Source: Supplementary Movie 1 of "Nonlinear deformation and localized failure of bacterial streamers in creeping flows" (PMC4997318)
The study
The authors pump liquid carrying bacterial flocs through a PDMS microfluidic channel containing staggered micropillars, at very low Reynolds number. Streamers, filaments of bacteria in self-secreted extracellular polymeric substance (EPS), form from the flocs attached to pillars. The authors study the mechanical behaviour of streamers in two Pseudomonas strains.

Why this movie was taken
EPS is invisible and the bacteria are too sparse to follow it well, so 200 nm red fluorescent polystyrene beads were added; they embed in the EPS and act as tracers. Here a Pseudomonas fluorescens streamer is filmed in red fluorescence on a microscope. Single panel; the pillars (dark discs, 50 µm in diameter) are near the bottom and the channel is 436 µm wide. Labels 1 and 2 are two tracked points inside the streamer, with their tracks overlaid. The movie is described as real-time; no clock is printed. It probably matches a figure with background flow held at about 8.9 × 10⁻⁴ m/s, about 30 min into the experiment.

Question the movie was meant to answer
How does the streamer material, followed at two points, behave over time under steady background flow?

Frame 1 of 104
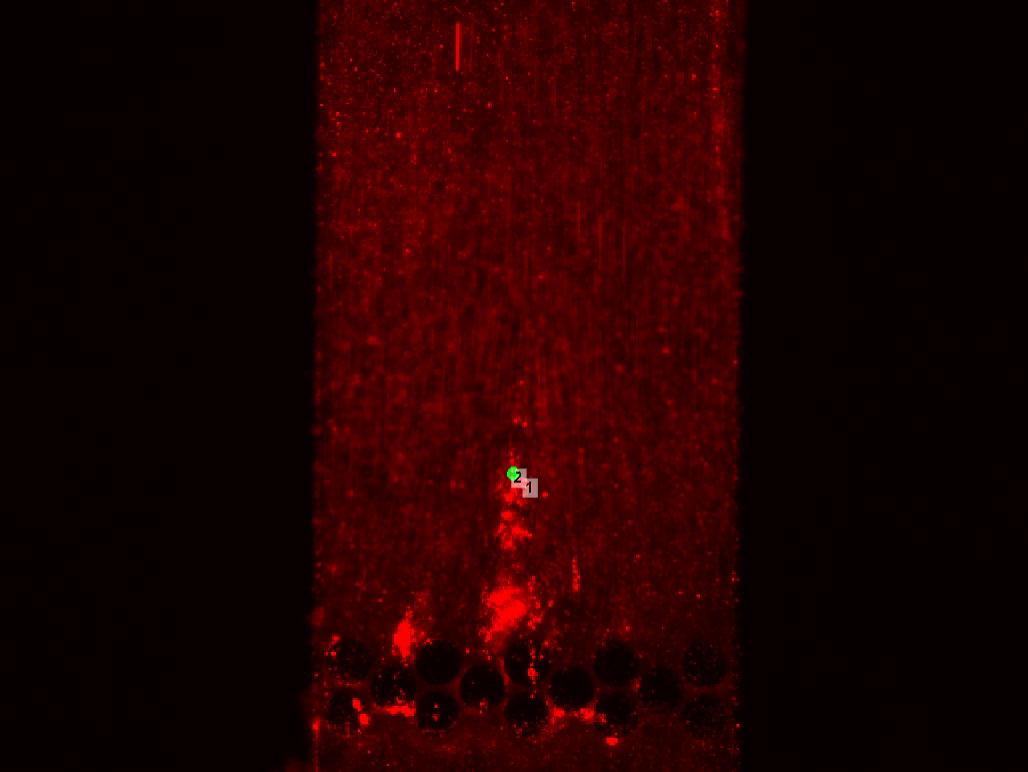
Pseudomonas fluorescens cells and their secreted EPS have formed a streamer, a soft filament tethered at the pillars and trailing into open channel. In other biofilms this matrix is a hydrated network of polysaccharide, protein and extracellular DNA whose physical crosslinks can stretch, slip and re-form, so it can behave as both elastic solid and viscous fluid. Flocs caught on pillars supply the material. At very low Reynolds number inertia is negligible, and viscous drag along the filament pulls against its anchorage. The experiment asks whether, under steady flow, the matrix holds a fixed stretch, keeps creeping, or fails.

The main streamer is already well developed: embedded beads mark a dense mass just beyond the pillars, then a narrowing, patchy strand reaching over 200 µm from them. That taper suggests material has been drawn out downstream, though uneven bead capture could also make it look patchy. A smaller mass sits on a neighbouring part of the array, and bead-rich deposits bridge some pillars. Faint streaks along the channel are probably free beads blurred by fast flow, whereas the streamer's beads stay punctate, as expected if the matrix holds them. Points 1 and 2 start close together in the distal strand, so their separation can report local stretching; one frame cannot yet show it.

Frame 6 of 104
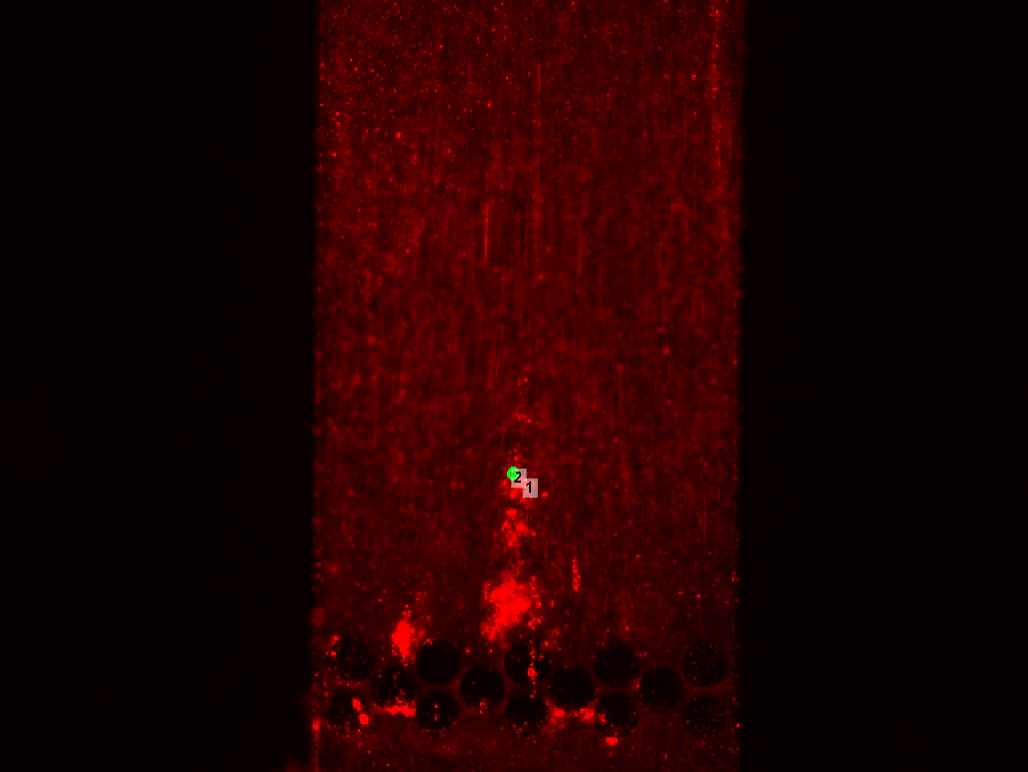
The streamer shifts bodily downstream under the drag, its anchored root included. The dense mass beside the pillars slides about 4 µm in these few frames, and the bead clusters of the distal strand move 2 to 3 µm with it. Pillars, stuck beads beside the root and the smaller neighbouring mass hold position, so this is movement of the streamer itself. The strand also swings sideways by about 4 µm, more than the root does, which fits a flexible filament bending about a yielding anchorage.

Free beads leave streaks tens of micrometres long within a single frame, so the matrix is retaining its beads and resisting a much faster flow. The most distal beads keep nearly the same spacing and the root moves at least as far as they do, so nothing here shows local stretching. The advance could be EPS slipping or being drawn out where it grips the pillars, or elastic give that will later reverse. Labels 1 and 2 show no track yet, so they do not decide between these.

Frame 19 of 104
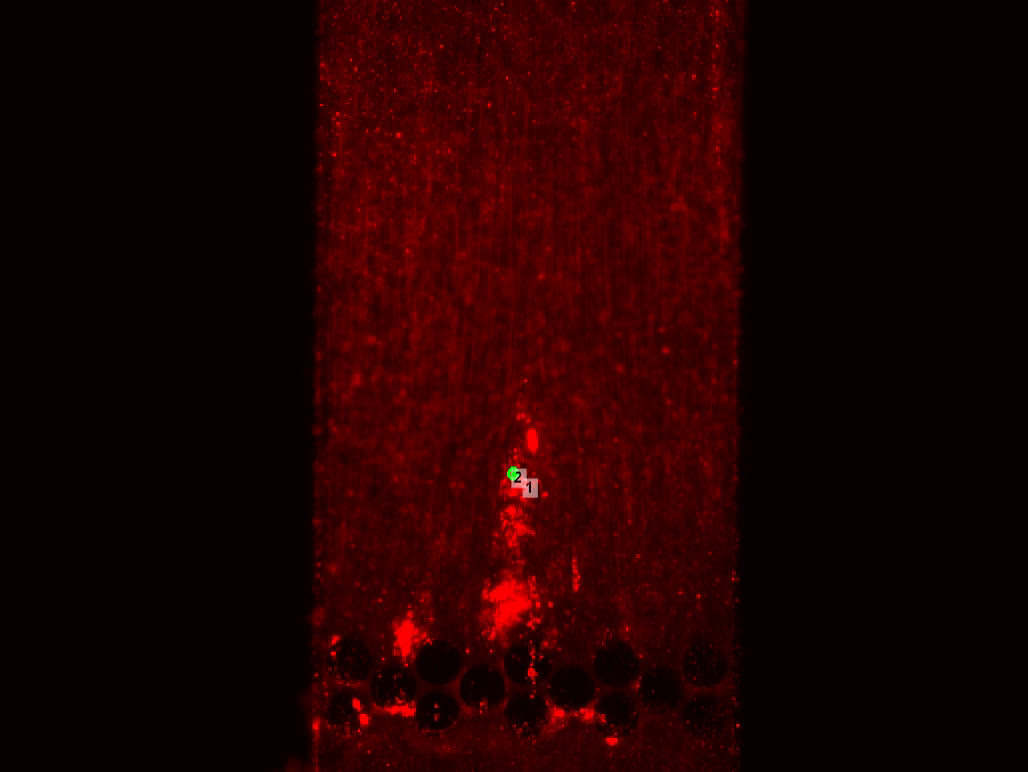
The streamer holds its ground while a compact, bead-laden clump sweeps past. The clump appears beside the dense mass near the pillars, passes the strand, then passes points 1 and 2 at about 40 to 45 µm per frame, with no obvious slowing. That pace is comparable to the free-bead streaks, so it is probably a floc or matrix fragment carried by the liquid. A faint smear upstream of the pillars shortly beforehand hints that it came through the array; the dense mass shows no matching loss, which argues against local shedding.

The flanking strand is not visibly dragged along, and the clump has not stuck to it by the latest frame. Flocs that do lodge could add material, but this one has not. The root and bead clusters gain only about 1 to 2 µm more downstream, while the strand's sideways swing grows a little and then partly reverses. The swing is therefore probably elastic sway, whereas the small downstream gain is kept, as creep or a slipped anchorage would leave it. Points 1 and 2 still show no track.

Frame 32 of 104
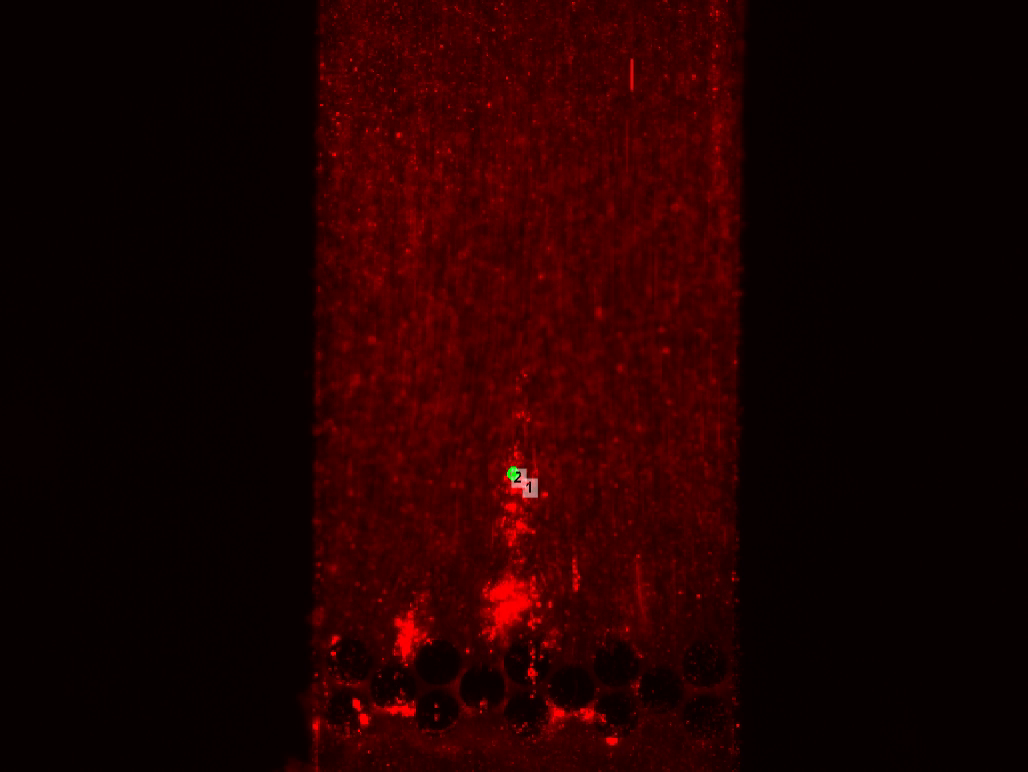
The streamer stays anchored while the liquid around it runs on, and its outermost material may be stretching. The tip bead ends the interval roughly 5 µm farther downstream, while the bead cluster just behind it hardly shifts. A small gap opening there would fit EPS drawn out beyond that cluster, but one bead is weak evidence and could also reflect local bending. The dense mass and points 1 and 2 do not visibly move, and neither point has drawn a track.

The passing clump never attaches. It accelerates after leaving the tip, from about 40 to over 70 µm per frame, which brings it near the pace of another free particle farther along the channel. This refines my last note: the clump was probably slowed beside the streamer, where no-slip surfaces hold back nearby liquid, although weak contact or a shift in depth could also explain it. That shear is the load the matrix carries, and so far it shows no break.

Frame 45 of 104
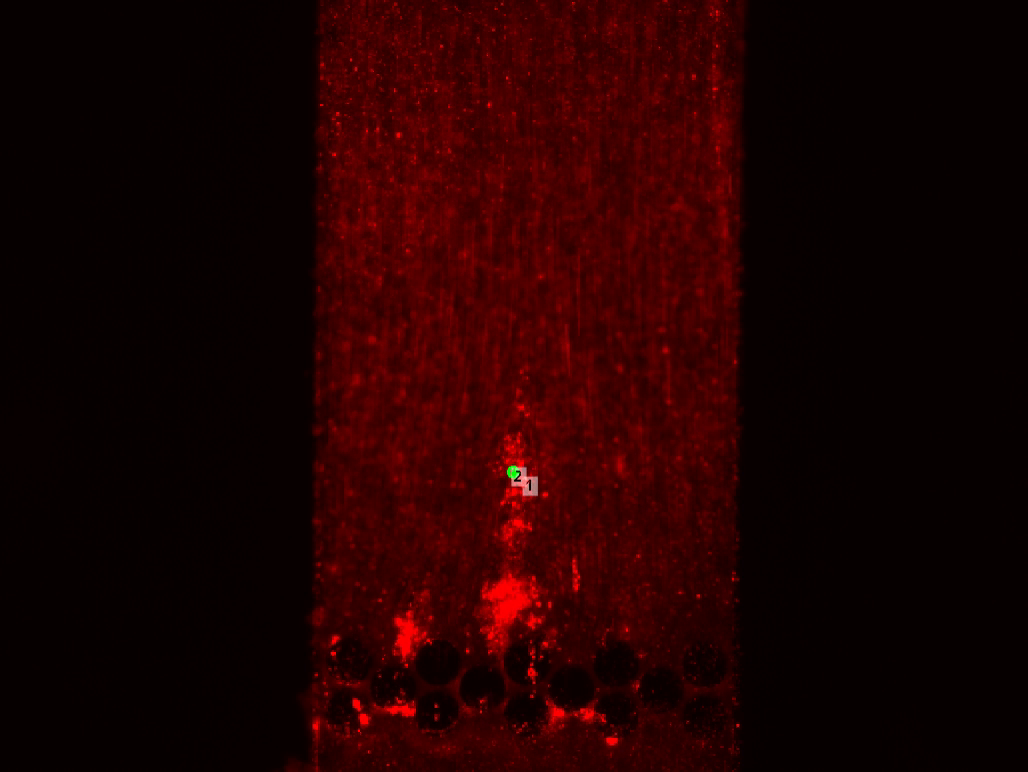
The streamer captures new material at its root, and its distal strand begins to move downstream just afterwards. Around frames 39 to 41 a diffuse, bead-bearing floc squeezes between two pillars, and by frame 42 it has lodged on the upstream edge of the dense mass, where it stays. Within the same few frames the bead cluster nearer the pillars steps about 3 µm downstream and the outer cluster about 6 µm, while the rest of the dense mass moves less than 1 µm. The timing suggests that the arriving floc added load or disturbed the anchorage, but one coincidence cannot prove it.

At the end of the interval points 1 and 2 shift together for the first time, by only about 2 µm. The outer cluster has by then gained roughly 5 to 8 µm, so the matrix between the points and that cluster has probably lengthened. Crosslinks slipping under sustained drag would produce this; slow elastic extension is not excluded.

The tip bead draws back a few micrometres, then returns nearly to its starting place, while the cluster behind it catches up. That narrows the gap I took as possible stretching at the tip, so bending or tilt is the better reading there. More beads also become distinct just beyond point 2. They may be matrix arriving from nearer the pillars, newly caught beads, or strand turning into focus. Nothing has broken.

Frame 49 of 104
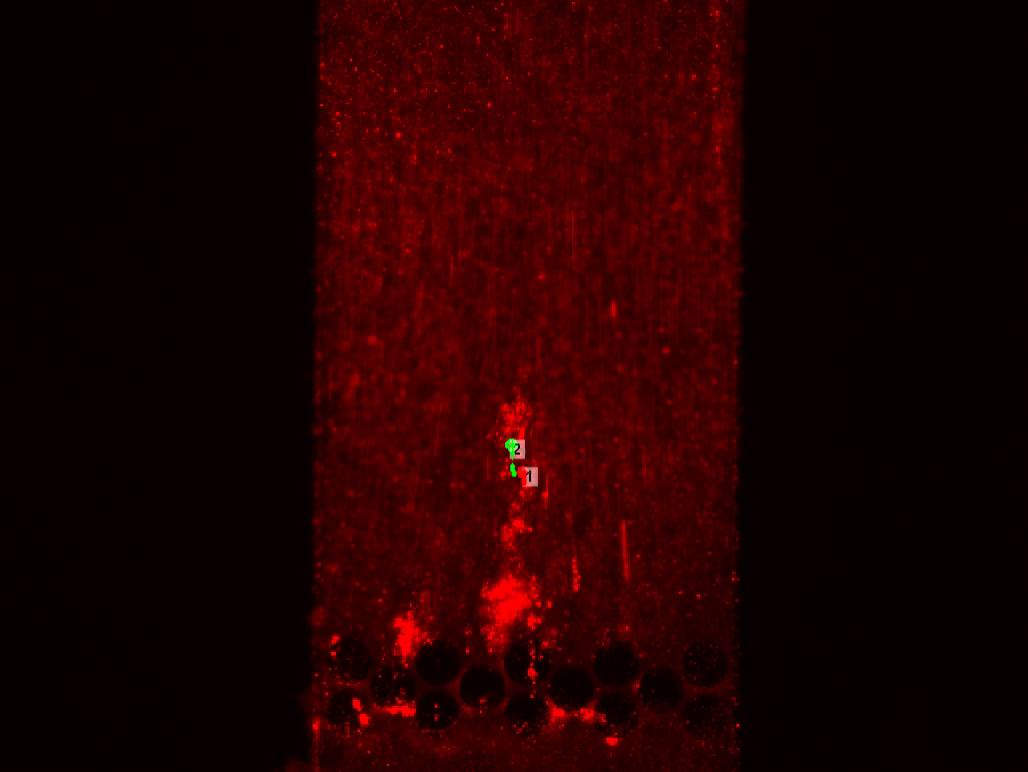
The streamer has shifted from slow creep to rapid local stretching, with the EPS between points 1 and 2 giving way most visibly. Point 2 advances about 28 µm and point 1 only about 10 µm, so their separation along the flow nearly triples, from about 10 to 28 µm. Point 2 moves 3 to 4 µm per frame at first, then about 13 and 8 µm, while the bead cluster nearer the pillars and the dense root stay put. The strand around point 1 also looks thinner and sparser.

Abrupt, localised lengthening under nominally steady flow suggests that crosslinks are failing or slipping in a weak section; as it thins, stress there would rise and speed further yielding. Point 2 still lags the free-bead streaks, so some matrix probably still tethers it.

The bead-rich patch beyond point 2 closes on the tip, which does not advance. This weakens my suggestion of lengthening there: the tip may be folding, tilting out of focus or held at a wall.

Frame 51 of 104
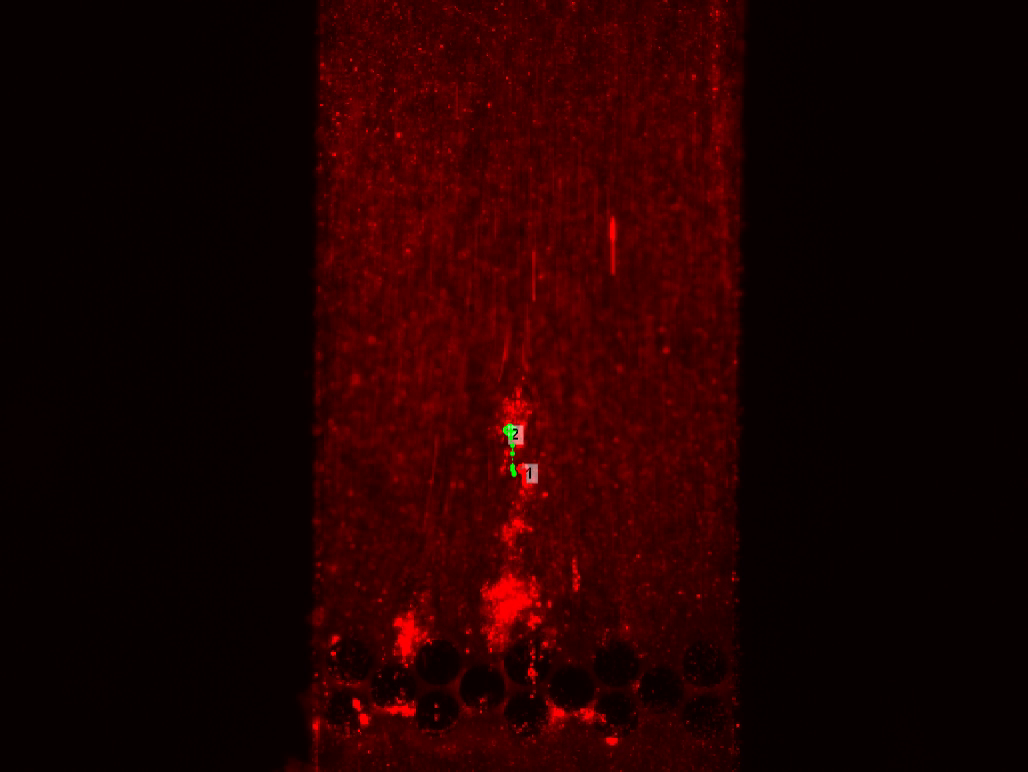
The weak section of the streamer keeps drawing out, but without running away. Point 2 advances another 15 µm or so, at roughly 8 and then 6 µm per frame, while point 1 gains only about 3 to 4 µm, so their separation along the flow grows by a further third or more. The root and the bead cluster nearer the pillars stay fixed, which keeps the strain in the distal strand.

Nearby free particles cover about 40 to 150 µm per frame, so EPS too sparsely tagged to see must still hold point 2 back. Sustained stretching with no recoil fits viscous flow of the matrix, probably through crosslinks slipping and re-forming. The slight slowing argues against my suggestion that thinning was speeding up the yielding, though two frames are too few to exclude it.

The bead-rich patch beyond point 2 moves downstream almost with it and looks narrower, so it is largely being carried by the extension behind it.

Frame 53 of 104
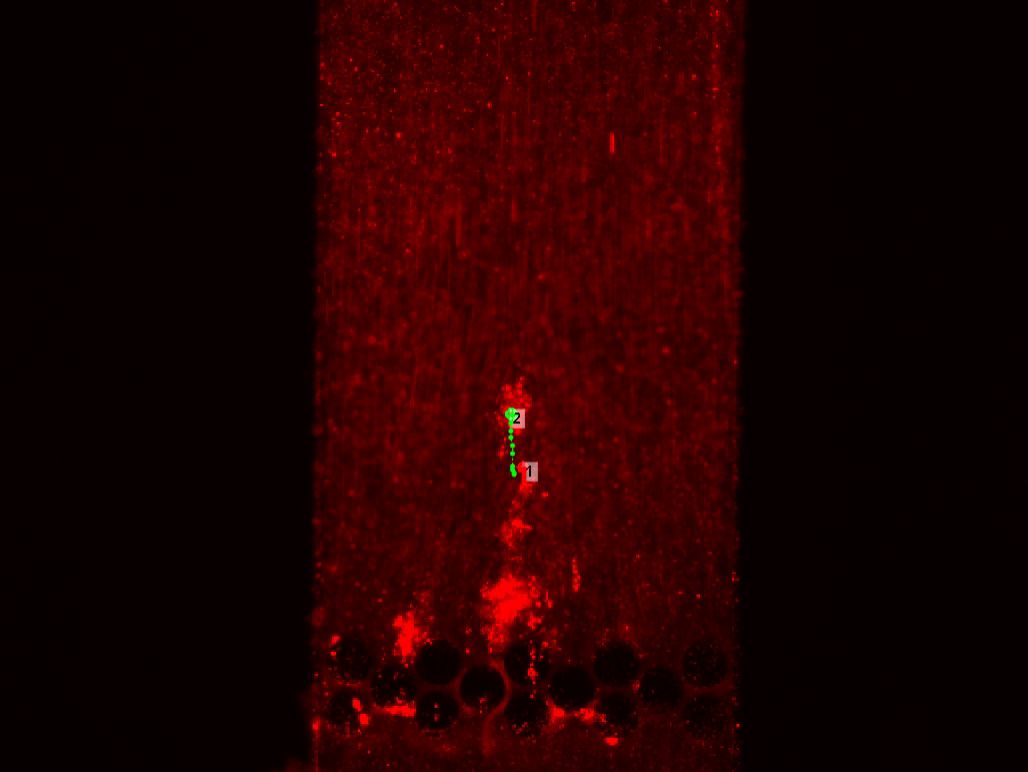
The streamer's weak section keeps flowing at a nearly steady pace. Point 2 advances about 8 µm in each frame while point 1 moves only about 2 µm in total, so their separation grows by roughly another third, and the root and the nearer bead cluster stay fixed. Steady lengthening without recoil again favours viscous flow of the EPS, with crosslinks slipping and perhaps re-forming fast enough to avoid rupture. The slowing I noted last time did not continue, so it was probably just variation.

The bead-rich patch travels about 13 µm, yet the outermost tip bead has hardly moved, so the gap between them keeps closing. That bead is probably stuck to a wall or to separate material, making it a poor gauge of streamer length.

Upstream, a long curved streak appears between pillars leading toward the root, probably a floc or aggregate swept through the array. I cannot tell whether it lodges, and the root shows no response yet.

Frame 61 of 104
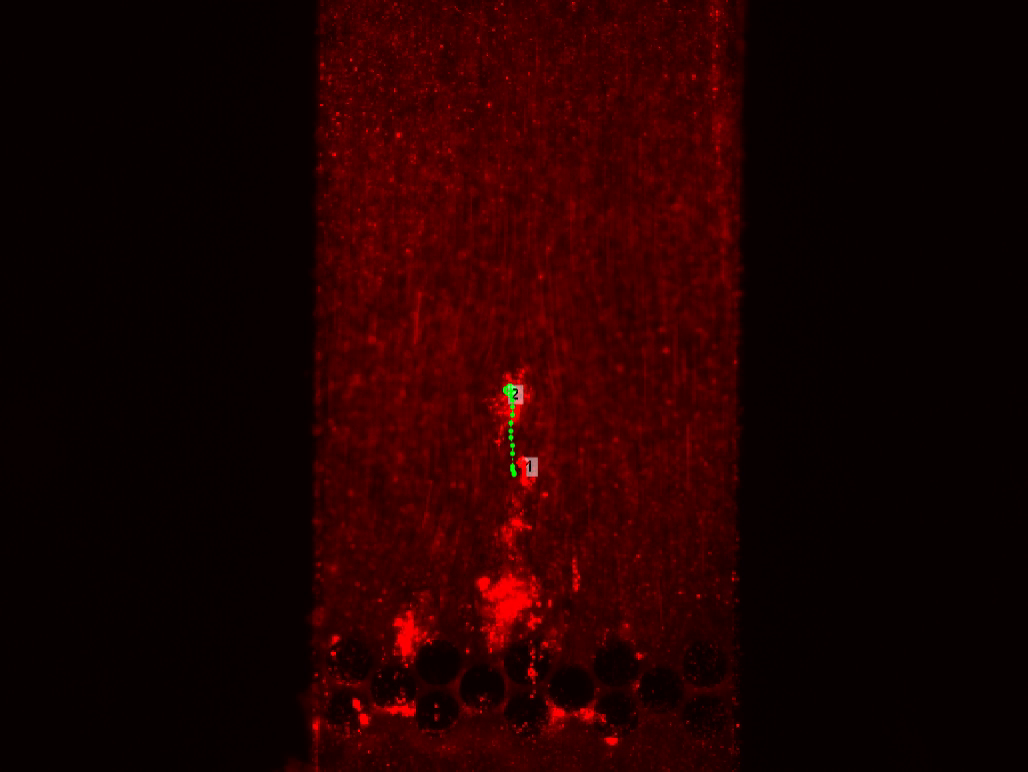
The streamer's extension slows to a near stall after its fast phase. Point 2 advances about 24 µm, at roughly 3 to 6 µm per frame until frame 57, then only about 1 µm per frame on average. Point 1 moves about 5 µm, so their separation still grows by roughly a third. Free particles still streak past, so liquid is still moving, and neither point springs back: the stretch is retained, consistent with viscous flow. The remaining matrix may be stiffening as EPS strands align and tighten.

Alternatively, the material ahead may be blocking it: the tip gains only a few micrometres while point 2 closes on it, so the bead-rich patch shortens and probably folds or bunches up.

A compact floc has lodged on the flank of the root and stays there, probably the aggregate I saw being swept through the pillars. The streamer thus gains material while stretching, though the root does not visibly shift and nothing ties the capture to the slowdown.

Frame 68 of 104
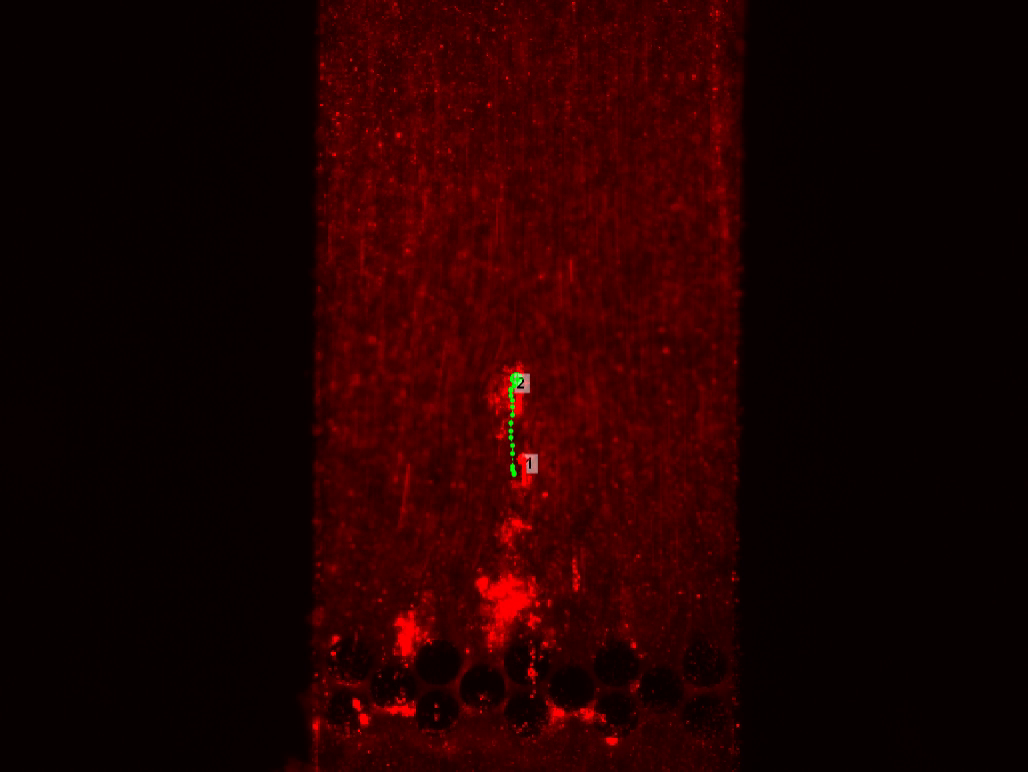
The streamer's weak section is still yielding, but slowly. Point 2 advances about 12 µm, roughly 2 µm per frame, while point 1 gains about 3 µm, so their separation grows by only about a tenth. "Near stall" in my last note was premature: this is slow creep, with no recoil, under flow that still streaks free particles past. EPS crosslinks probably keep slipping, while aligned strands or a slow relaxation of the load hold the rate down.

Point 2 also drifts about 7 µm sideways and nears the tip, which stays almost where it was. Beads on its flank hardly move, so material within the distal patch is sliding past its neighbours. That supports bunching or folding at the tip, though rotation or a change in depth could look similar.

The strand between point 1 and the fixed nearer cluster shows fewer beads, suggesting thinning there too, or beads leaving focus. The root and its captured floc stay anchored.

